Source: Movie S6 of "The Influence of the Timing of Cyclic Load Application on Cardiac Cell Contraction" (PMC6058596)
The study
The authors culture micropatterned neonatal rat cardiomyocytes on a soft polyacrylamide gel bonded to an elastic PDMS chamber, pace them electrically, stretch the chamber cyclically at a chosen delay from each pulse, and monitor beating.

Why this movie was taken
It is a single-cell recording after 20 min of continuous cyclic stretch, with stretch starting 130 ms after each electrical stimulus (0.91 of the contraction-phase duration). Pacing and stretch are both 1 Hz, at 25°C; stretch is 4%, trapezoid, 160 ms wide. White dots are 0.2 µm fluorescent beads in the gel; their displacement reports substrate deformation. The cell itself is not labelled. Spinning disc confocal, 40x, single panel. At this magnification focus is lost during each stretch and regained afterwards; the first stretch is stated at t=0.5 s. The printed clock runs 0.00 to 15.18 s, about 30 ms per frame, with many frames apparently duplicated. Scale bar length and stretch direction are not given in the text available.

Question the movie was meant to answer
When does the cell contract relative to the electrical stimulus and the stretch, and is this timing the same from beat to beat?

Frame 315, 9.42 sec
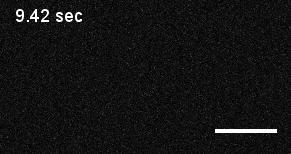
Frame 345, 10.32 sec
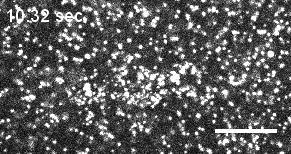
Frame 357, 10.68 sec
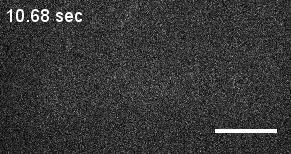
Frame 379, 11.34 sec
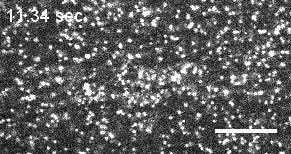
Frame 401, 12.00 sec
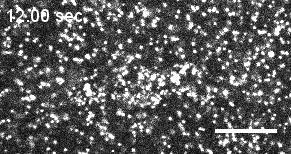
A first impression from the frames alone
The early beat walks forward through the pacing cycle until the pulse can capture again, giving a double beat. Seen: the lead of the early beat over its inferred pulse grows 0.07, 0.14, 0.30 s over the cycles near 10.2, 11.2 and 12.2 s, and the third is a double beat. It then grows 0.18 to 0.32 s at 13.2 and 14.2 s, again ending in a double. The first two cycles (0.27 then 0.37 s, then double) and the pair near 7.3 and 8.3 s (0.09 then 0.34 s, then double) do the same. Inference: this is a Wenckebach-like phase walk, as expected if a faster intrinsic rhythm slides past the stimulus until the pulse leaves the refractory window. The notes describe the doubles but treat them as separate events. An exception is the step from 0.24 to 0.07 s near 9.3-10.2 s, which runs backwards, and the 4.1 s early beat is followed by an in-step beat.

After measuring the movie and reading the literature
Early heartbeats drift, but not beyond chance
A paced and stretched rat heart cell often beats early by an amount that changes from cycle to cycle, and gives a visible second beat only when the pulse comes at least a third of a second after the early one, but 16 cycles cannot show that the earliness grows step by step rather than at random.

The walk comes first, because it fails its test. The reader proposed that the early beat's lead grows cycle by cycle until the pulse captures. Of seven early beats without a visible double, five are followed by a longer lead; shuffling gives 3.8 (P = 0.24). Successive leads in these pairs are uncorrelated (r = 0.09, P = 0.39). A regular walk is excluded. A noisy one is not: with the observed scatter, 16 cycles have 30% power. The decisive test, about 60 cycles with marked pulses, cannot be run on these movies.

Some measurements lean the reader's way. All 4 doubles follow an early cycle without one (P = 0.026), although the threshold was post hoc and P is 0.12 if the last cycle counts. Shuffling all 16 leads gives P = 0.05 and 0.036, helped by clustered in-step cycles.

The raw observation holds. Beads move inward toward the cell's middle at each beat, and focus is lost every 33 frames, fixing the pulse by inference. Four of 16 cycles are in step; 12 are early by 0.09-0.38 s. The named runs are there: 0.12, 0.18, 0.35 s; 0.235, 0.36 s; 0.29, 0.38 s; 0.09, 0.335 s. The 10.2 s onset is poorly focused.

Doubles follow a rule in this cell. Four of 4 early beats leading by 0.335 s or more, with the pulse filmed, had a second rise, 56-72 ms after the pulse. None of 7 leading by 0.29 s or less had one in view. View ends 85-115 ms after the pulse; slower capture could be hidden, since a beat is over about 0.3 s after onset. A refractory limit is therefore an inference. Fig S2D, another cell, fits: about 0.45 and 0.42 s gave doubles, 0.27 s did not.

Other movies do not show the walk (0 of 5, all too short). Video_3 gives doubles in consecutive cycles while lead shrinks from 0.44 to 0.40 s, so growth is not required. Video_1 is in step in 6 of 6 cycles.

The source paper plots these beats in Fig 5C and their shifts in Fig 5D, explains doubles by large shifts, and calls spontaneous beating stochastic. It does not examine order. The closest mechanism elsewhere is phase resetting in paced spheroids (PMC12900431). 'Wenckebach' does not fit, as visible pulse-to-beat delay stays within 36-72 ms. What is left as new is a capture threshold measured in one cell. That stretch causes the early rhythm is not tested here.

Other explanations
1. Noisy oscillator walking through the stimulus and reset on capture (the reader's idea), about 0.22. For: 5 of 7 upward steps, the P values above, and Fig S2D, where lead drops after one double and rises before the next (0.45, 0.27, 0.42 s; one step only). Against: slope 0.18 rather than 1, 2 of 7 backward steps, two pauses of 1.18 and 1.12 s, shrinking leads across doubles in Video_3. Power at 16 cycles is only 30%; such a walk gives r of 0.09 or less in 9% of runs.
2. Regular walk (interval SD 0.03-0.06 s), under 0.02: predicts r about 0.8-0.9.
3. Unseen beats in the blackout, about 0.05 as the main explanation. A tracked beat is near baseline 0.27-0.30 s after onset, and all 15 filmed returns look relaxed once focus is good (from about P+0.56 s), so a beat starting more than about 0.3 s after the pulse would be seen, but one starting at 0.12-0.25 s could hide. Fig 5C draws a dashed second beat in cycle 9 peaking near 9.7 s; I see none of it in the well-focused frame at P+0.56 s, and the paper calls dashed lines guides to the eye.
4. Stretch-triggered early beats, about 0.05: lead varies 0-0.38 s under fixed stretch timing; not directly testable without an unstretched phase.
5. Focus artefact, about 0.02: could shift cycle 10, not the other beats.
6. Literal Wenckebach: not seen; visible pulse-to-beat delays span only 36-72 ms.

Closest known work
Nearest: PMC6058596 (source, opened): same leads and doubles, same explanation of doubles by large shift. Left over: only the measured threshold in one cell and the test of lead order, which is negative or underpowered.
PMC12900431 (opened at passages): periodically stimulated hiPSC-cardiomyocyte spheroids, phase-response curves, modulated parasystole with a refractory period. Same kind of competing rhythm; differs in human spheroids, light pacing and no stretch.
PMC5797104 (opened at passages): oscillator theory of mechanically driven cardiomyocytes with phase slips and noise; no electrical capture.
PMC9541716 (opened at passages): correlated beat-interval variability and stretch response in murine cultures; no pacing conflict.
Search for Wenckebach rhythms in stimulated heart-cell aggregates found nothing relevant in open PMC.

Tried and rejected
Raw principal component of displacement: contaminated by refocus, replaced by template plus affine fit. Onset threshold: almost no effect, except that at 40% the second beat of cycle 8 is cut off by the blackout. Shuffle of all 16 leads gave P = 0.036 and 0.05, but within the 7 early pairs r = 0.09. First multi-movie run returned nothing; a faster one worked for Videos 1, 3 and 5, not 2 and 4. Search for hidden second beats: none visible, short-latency ones not excluded. Duplicate frames: none found.

